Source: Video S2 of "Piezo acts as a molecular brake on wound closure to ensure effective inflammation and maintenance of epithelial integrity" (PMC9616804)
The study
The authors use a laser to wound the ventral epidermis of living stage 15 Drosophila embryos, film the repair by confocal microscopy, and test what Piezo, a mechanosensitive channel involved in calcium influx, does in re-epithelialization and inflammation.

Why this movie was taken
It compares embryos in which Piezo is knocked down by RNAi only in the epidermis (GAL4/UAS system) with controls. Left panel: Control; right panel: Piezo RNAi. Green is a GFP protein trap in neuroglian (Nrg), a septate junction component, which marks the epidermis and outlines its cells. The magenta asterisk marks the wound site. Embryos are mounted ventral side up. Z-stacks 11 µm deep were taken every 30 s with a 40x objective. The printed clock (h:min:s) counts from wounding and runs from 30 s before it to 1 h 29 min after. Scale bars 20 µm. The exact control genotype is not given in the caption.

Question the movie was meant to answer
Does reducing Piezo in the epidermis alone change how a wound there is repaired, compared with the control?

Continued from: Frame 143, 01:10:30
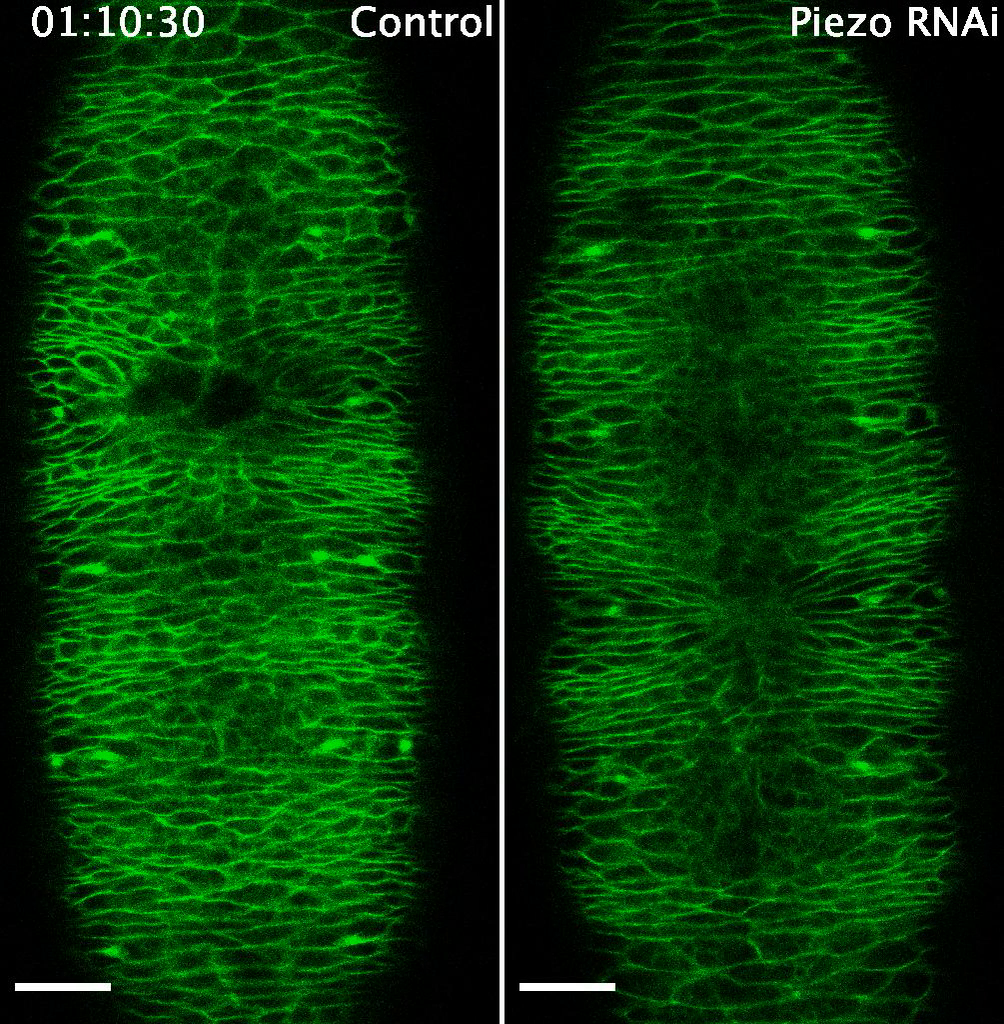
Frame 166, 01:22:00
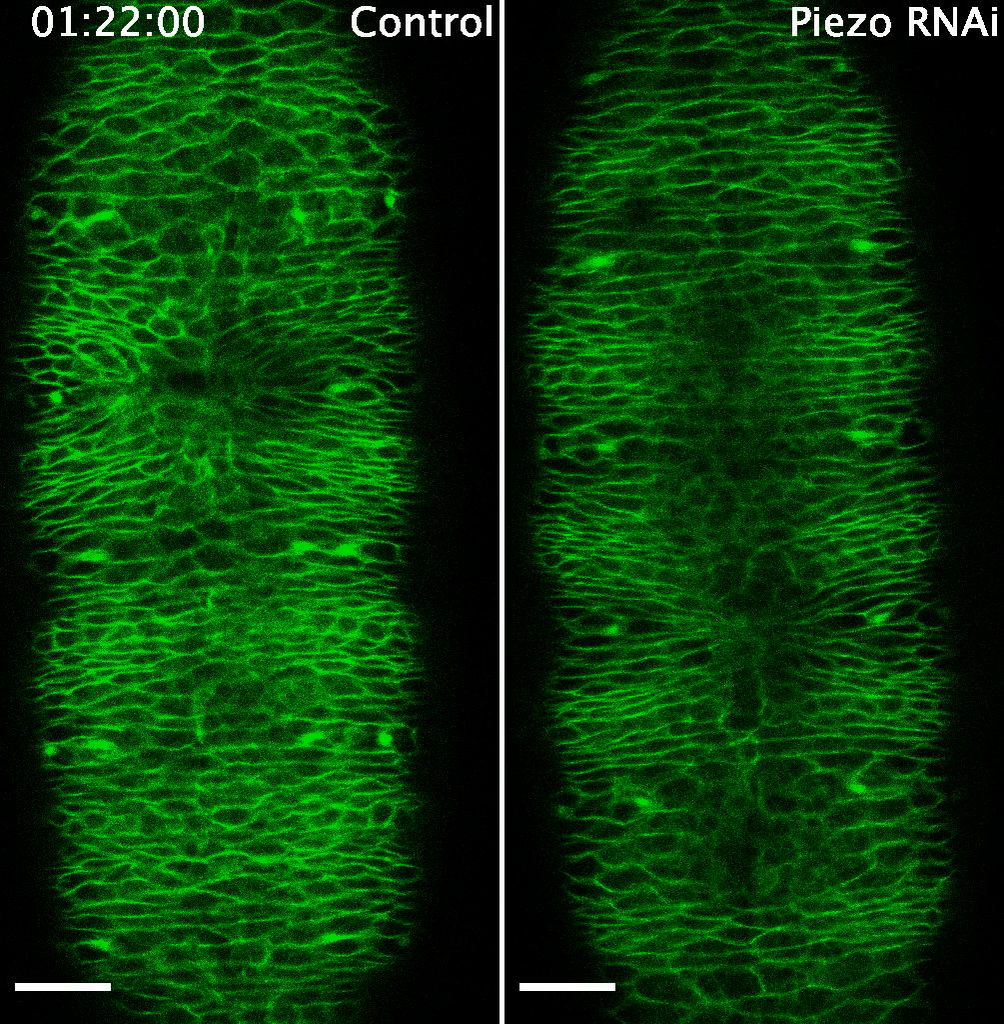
The control epidermis is now closing its wound rapidly, reaching roughly the stage the knockdown reached at 59 min, over 20 min earlier. Its gap shrinks from about 29 × 14 µm to a single slit of about 10 × 5 µm. The midline strand had split the gap in two: one lobe shrinks from about 72 min and is nearly gone by 80 min, while the other narrows more slowly into the slit. The strand thus most likely consists of bridging cells or joined edges, which would leave two short gaps to seal instead of one long one. Rows fan into the site as they did in the knockdown, suggesting a similar final pull, though the clusters again converge in other segments too.

The knockdown stays shut and its rows remain fanned, with diffuse Neuroglian where they meet, so junction rebuilding remains unproven. Its flanking sensory clusters, however, move about 1 µm apart while pairs in other segments come about 2 µm closer. The sheet beside the healed wound may therefore be starting to relax. In this pair, reduced Piezo changes the timing of closure more than its final outcome.

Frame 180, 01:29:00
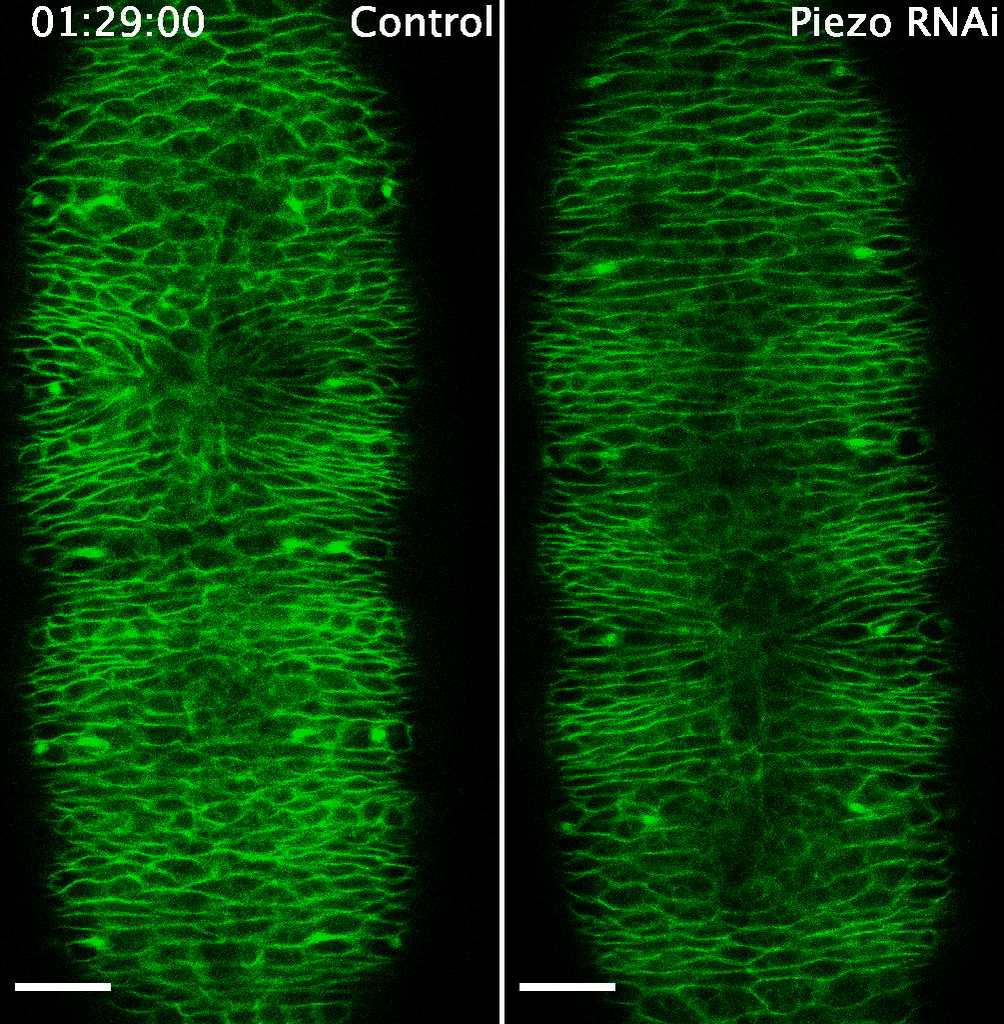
The control epidermis has now shut its last visible opening, roughly 20 min after the knockdown. Its 10 × 5 µm slit narrows to a faint line by about 85 min and is no longer distinct by 86-87, leaving only a dim patch where the rows converge beside the bridging strand. Opposing edges have probably adhered. Neuroglian at both closure points is about as bright as nearby unwounded midline but poorly resolved, so neither embryo shows rebuilt septate junctions. Rows remain fanned in both. In the knockdown, though, the flanking clusters move another 1 µm or so apart while pairs elsewhere keep narrowing, so its flanks are probably relaxing; the control's show no such change.

From a gap of about 40 × 18 µm, both embryos needed about 40 min to close. The control's lag thus arose mainly before that, in its slow middle phase, not from a weaker final pull. Reduced epidermal Piezo may let closure continue through that phase, perhaps through altered calcium signalling to actomyosin or adhesion. Loss of epidermal Piezo1 likewise speeds wound closure in mice, where the channel promotes retraction of the keratinocyte edge (PMC8577841). One embryo each cannot exclude ordinary variation in age, wound size or depth.

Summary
The ventral epidermis is a single cell layer, so repair means the surviving cells must cover the gap. Neuroglian marks their septate junctions. Both sheets are intact at -00:00:30. After wounding, junctions are lost and clusters flanking the wound spring apart, consistent with recoil of a tensed tissue. The gaps are largest at about 3-4 min. By 13:00 they are lenses about 58 µm long that have begun to narrow, about a quarter larger in area in the control, and by 24:30 each has lost a little over a third of its area.

The knockdown then closes steadily, to about 13 × 9 µm at 47:30, and loses its last visible opening at about 64-65 min. The control lags, still measuring about 40 × 18 µm at 47:30 with margins barely changing until 59 min. It then closes quickly, partly as two lobes, by about 86-87 min. In both, surrounding rows fan into the closure point. Smooth margins and tapering corners fit a contracting actomyosin cable and zipping edges, known from other work (PMC4876545), but actin, calcium and Piezo itself are not visible here.

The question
Partly. In this pair, the embryo with epidermal Piezo knockdown closes about 20 min earlier. The two keep the same relative pace to 24:30, then diverge: by 47:30 the knockdown has about an eighth of its 13:00 area left and the control nearly half. At 01:10:30 the knockdown has no visible opening while the control remains open, and at 01:29:00 neither has one. The paper's companion movie (Video S1) of a Piezo mutant agrees: the mutant wound is nearly closed by about 59 min while its control is still open at 89 min. Epidermal Piezo may therefore slow closure but is apparently not needed for it, although RNAi may be incomplete. The control's slow middle phase accounts for most of the lag. One embryo each cannot rule out differences in age, wound size, depth or genetic background, and knockdown efficiency is not shown. Inflammation and restoration of the barrier are not tested.

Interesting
1. *A strand at the ventral midline divides the control gap.* It reaches in from one margin at about 29 min, crosses the gap from about 62 min and lines up with junctions along the midline. Bridging cells or joined edges may have split one wound into two and sped late closure. Moderately sure; deeper tissue or remnants remain possible. Image actin and membranes in optical cross-section.

2. *A faint mesh brightens inside one half of the control gap.* It could be dying cells, advancing epidermis or macrophages. In a companion movie, labelled macrophage-like cells pack the lateral parts of a control wound from about 19 min. Sure of the brightening, unsure of the cells. Label macrophages and dying cells in epidermal knockdowns.

3. *The epidermis narrows away from the wound, more in the control.* Between 47:30 and 01:29:00 paired clusters in other segments approach by about 7-11 µm in the control and 5-6 µm in the knockdown, and many control cells become rounder. In the knockdown, the pair beside the healed wound instead separates by 2-3 µm after 01:10:30, as if relaxing. Development may reshape the sheet and alter the tension against which wounds close, and the embryos may differ in age. Moderately sure; curvature and focus affect distances. Film unwounded, age-matched embryos of both genotypes.

